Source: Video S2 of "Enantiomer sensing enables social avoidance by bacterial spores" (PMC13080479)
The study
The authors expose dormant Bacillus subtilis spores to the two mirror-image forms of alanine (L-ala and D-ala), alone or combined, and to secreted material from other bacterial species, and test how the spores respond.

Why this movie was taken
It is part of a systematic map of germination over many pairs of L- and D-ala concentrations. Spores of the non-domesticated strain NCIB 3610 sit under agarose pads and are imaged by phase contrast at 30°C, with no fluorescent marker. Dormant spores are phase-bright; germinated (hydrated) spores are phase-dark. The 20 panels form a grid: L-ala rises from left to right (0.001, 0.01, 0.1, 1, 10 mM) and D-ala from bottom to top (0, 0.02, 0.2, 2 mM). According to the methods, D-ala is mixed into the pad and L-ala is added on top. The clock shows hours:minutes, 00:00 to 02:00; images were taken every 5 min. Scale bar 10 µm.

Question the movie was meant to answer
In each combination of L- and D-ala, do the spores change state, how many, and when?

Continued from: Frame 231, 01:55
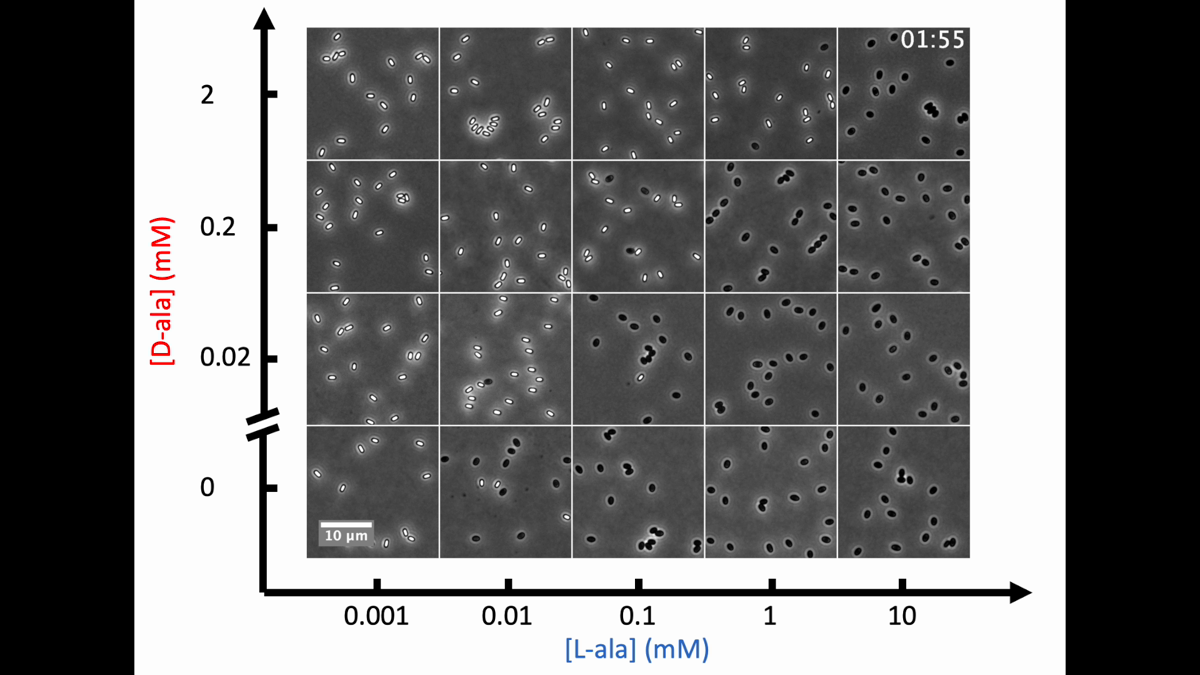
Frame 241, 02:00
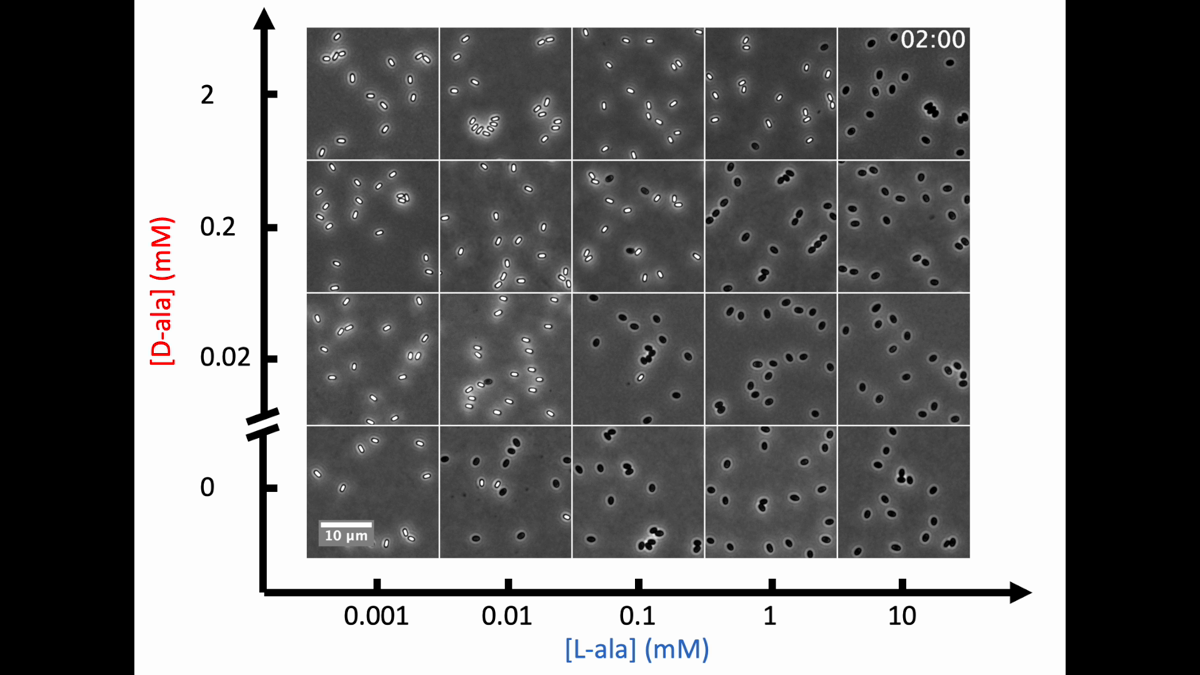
No spore visibly commits in the last 5 min, so the two-hour map ends in a near-steady split set by the L-to-D balance. At 5:1 or above, every visible spore has hydrated except the single holdout at 0.1/0.02 mM. At 0.5:1 only one to three per condition have done so, and at lower ratios none, as expected if D-alanine competes at GerA. Without D-alanine, L-alanine also has a floor: none respond at 0.001 mM, but about three-quarters do at 0.01 mM.

The lone responder at 0.01/0.02 mM is still greyer than most hydrated spores over an hour after it changed, perhaps because its cortex breakdown or core hydration is incomplete, though focus could contribute. Its bright neighbour stays dormant, again showing that contact is not sufficient.

Still-bright spores are unresponsive within two hours; whether they are permanently blocked or could recover once D-alanine is removed was not tested here.

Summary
Dormant *B. subtilis* spores sense the balance of L- and D-alanine. From other work, L-alanine activates GerA in the inner membrane, where D-alanine is a competitive inhibitor (PMC8617281); Ca-DPA then leaves, the cortex is degraded and the core hydrates, turning the spore phase-dark. All spores begin bright at 00:00. The first hydrate by 00:10 at 10 mM L-alanine, and nearly all at 1 and 10 mM without D-alanine have done so by 00:25. D-alanine lengthens the wait and, at low L-to-D ratios, keeps most or all spores dormant. At 5:1, just over half hydrate by 00:40 and nearly all by 01:40. At 0.5:1, only one to three per condition respond, starting between about 00:50 and 01:15. At 0.01 mM L-alanine alone, spores commit slowly until about 01:50. Most individual cores darken within about 10 min at every dose, so most of the spread comes from the lag before commitment. By 02:00 the population has nearly settled. These patterns fit competition at GerA, but the movie does not identify the receptor.

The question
The movie clearly answers which conditions change state and when, but only partly how many, because each panel shows only about 10–25 spores. Without D-alanine, every visible spore hydrates at 0.1 mM L-alanine or above by 00:40, 10 of 13 at 0.01 mM and none at 0.001 mM by 02:00. With D-alanine, every visible spore at 5:1 or above germinates except one at 0.1/0.02 mM L/D (01:40, 02:00). At 0.5:1, one to three per panel do (01:10, 01:25); at lower ratios, none. D-alanine therefore changes both timing and number. The grid has no D-alanine-only panel, but in the paper's companion movie spores given only D-alanine stay bright for two hours. Whether the dormant remainder is blocked or merely very delayed is unresolved. Because L-alanine was added on top of pads already holding D-alanine, the shared early wait may include diffusion.

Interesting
1. *Ratio sensing over a wide range.* The boundary lies between 0.5:1 and 5:1 over a 100-fold range of absolute doses. Timing follows the ratio too: the median spore loses brightness at about 25 min in both 50:1 conditions and at 35–40 min in all three 5:1 conditions. The pattern is clear; competitive binding is likely but unproven here. Finer ratios, GerA binding-site mutants and a germinant acting through other receptors would test it.

2. *Neighbours do not set the timing.* Touching spores can differ by 45 min, and isolated spores also commit late. I am fairly confident that contact is neither necessary nor sufficient. Receptor number is known to contribute to such spread (PMC12077093), but that it does so here is a guess. Imaging tagged GerA before germination, in spores with known positions, would test this, while DPA-deficient neighbours would test for weak Ca-DPA help.

3. *A small, early-ending leak at 0.5:1.* After 01:25 no new spore commits there, and one responder stays greyish. This may mean rare sensitive spores, fading receptor activation or incomplete cortex breakdown; confidence is low. Racemase could also shift the local balance, since spores lacking the coat racemase YncD germinate more at micromolar L-alanine (PMC7911427). Longer imaging of many more spores, racemase mutants, D-alanine washout, and Raman tracking of Ca-DPA in *cwlJ* and *sleB* mutants would separate these.

